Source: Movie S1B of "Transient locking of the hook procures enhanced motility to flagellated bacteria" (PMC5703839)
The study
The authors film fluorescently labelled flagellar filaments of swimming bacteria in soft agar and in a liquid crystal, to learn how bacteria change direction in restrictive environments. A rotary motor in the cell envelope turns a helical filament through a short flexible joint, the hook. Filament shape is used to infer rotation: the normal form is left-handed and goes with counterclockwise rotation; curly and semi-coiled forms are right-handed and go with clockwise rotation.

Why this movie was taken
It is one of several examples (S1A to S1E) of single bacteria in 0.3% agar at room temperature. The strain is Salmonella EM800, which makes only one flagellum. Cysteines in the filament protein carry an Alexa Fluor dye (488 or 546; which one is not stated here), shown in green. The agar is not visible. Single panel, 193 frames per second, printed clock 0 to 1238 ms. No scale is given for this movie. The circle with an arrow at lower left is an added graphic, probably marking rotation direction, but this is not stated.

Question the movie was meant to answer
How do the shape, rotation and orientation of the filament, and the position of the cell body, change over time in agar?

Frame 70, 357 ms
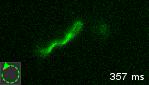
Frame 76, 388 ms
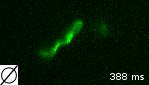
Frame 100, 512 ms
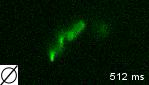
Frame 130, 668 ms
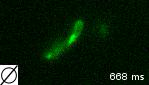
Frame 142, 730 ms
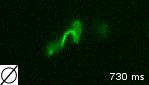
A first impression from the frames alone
The body pivots one way and then back during the marked pause. Seen: the body tips 15–20 degrees flatter at about 395–425 ms, holds for roughly 200 ms, then steepens by about 25 degrees in 45 ms from 620 ms and is nearly upright by 730 ms. The neighbouring out-of-focus patch stays in place, so this is not field drift. Inference: simple relaxation of one stored strain should run one way and slow down. A delayed return that passes the starting angle suggests a second energy input, such as slow torque of the opposite sign, or a second strained agar contact letting go. More than half the total turn is complete before the clockwise mark, so fast reversed rotation cannot account for all of the reorientation.

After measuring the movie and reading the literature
Trapped bacterium tips, then turns back before escaping
In one bacterium stuck in agar, while its single flagellum is marked as not rotating, the body tips about 20 degrees in 30 milliseconds and then turns back past its starting angle over about 300 milliseconds; the paper already reports the later turn and explains it by the motor swinging a locked joint.

A Salmonella cell is stuck in soft agar. Its one flagellum turns, stops, and the cell then reorients and leaves. The cause of what happens in between cannot be tested here: hook, motor and agar are unseen, and this is one cell.

Two body turns are real in this cell (1 of 1). A rod fitted to the far part of the body gives about 53 degrees before the pause. One frame after the no-rotation mark the body tips by 15-22 degrees in about 31 ms, against a baseline scatter of 1.6 degrees. A neighbouring out-of-focus object stays within 0.3 pixel.

The described timing is wrong. There is no 200 ms hold. The body starts back at once, reaches about its starting angle by 535 ms with short templates (the long template falls slightly short), rests about 70 ms, then turns past it from frame 118. About 40% of the net turn, not more than half, is done by the clockwise mark, using an angle judged by eye.

The distal filament stays within 0.15 pixel during the first pivot and shifts only afterwards, at frames 83-86. That makes filament thrust unlikely for the first pivot. The return is less clean: the filament creeps by one to two pixels, and its proximal part steps at frame 120, about when the second pivot begins. A release from the agar may therefore contribute.

The source paper already reports the second turn. It cites frames 125-150 of this movie as the body rotating opposite to the filament, through a temporarily rigid hook. The first reader's 'slow torque of the opposite sign' is close to the authors' own explanation. The first pivot and the gradual return appear in neither text nor any main figure.

I infer that the first pivot releases stored twist or bend and that the return is slow motor turning with a locked hook. One conical rotation of a tilted body remains a serious rival: end-cap sharpness dips by about 13% at the extreme of the first pivot, as a mild tilt would give.

The two-way pattern was clear in 0 of 4 other agar movies. S1A turned one way; S1E flattened by about 20 degrees before its no-rotation mark, which weakens any link between tipping and the pause; S1C and S1D could not be measured. The nearest known result is the source paper. What is left is one fast, unexplained pivot in one cell.

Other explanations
1. One slow rotation of an off-axis or bent body about a cone, seen as down then up in projection; about 0.25 as the main cause. For: end-cap sharpness falls from 0.250 to 0.217 at frames 82-85 and 0.222 at 106-120, and width falls from 8.7 to 8.1 px at 82-85, consistent with mild tilt; the filament base changes side of the body midline and back, though tilting against a fixed filament would also do this. Against: side sharpness nearly constant (0.195-0.222); turn rates differ (570 vs 130-330 deg/s). Only a synthetic 1 px blur was tested (0.210 to 0.183).
2. Agar recoil or a second contact letting go; about 0.15. For: filament creep and the proximal step at frame 120 coincide with the start of the second pivot. Against: the first pivot precedes the filament slip (77 vs 83); the neighbour patch does not move, though it does not report local agar.
3. Drift, repeated frames or fitting error; under 0.05. Patch fixed, four measures share the shape, though amplitude varies with template.
4. Thrust of a rotating filament; under 0.05 for the first pivot, since the distal filament is still. Less firmly excluded for the return, because the filament creeps, but no steady rotation is seen.

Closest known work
PMC5703839 (opened; the source and nearest): same movie, same second pivot, motor-driven body counter-rotation. What is left: the fast first pivot and the angle curve, in one cell. PMC9133114 (opened, passages): hook stiffness rises with torsional load; bead assays, no trapped body. PMC13188907 (opened, passages): P. aeruginosa in agar, confined body reorients repeatedly while the filament swings and is intermittently trapped; different species, no fast pivot against a still filament described in the passages read. PMC12205082 (opened, passages): P. putida turning and trapping in agar; no body angle within a pause in the passages read. PMC7326100 (not opened, search summary only): E. coli reversal without motor switching.

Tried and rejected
Withdrawn: my first draft said the filament was nearly still during most of the return; registration shows it creeps. Fixed-axis filament kymographs saturated and their wave shifts are not used. Rotation before the pause peaks near 84 Hz, close to the 96.5 Hz limit and possibly aliased, so rotation sense is not claimed. Fits in S1C and after frame 146 of S1B jump onto bright filament. S1E moments failed for frames 40-80 and mix body with filament. Five searches showed no two-way body pivot. Fifth movie slot unused: liquid-crystal cells cannot show the pivot.

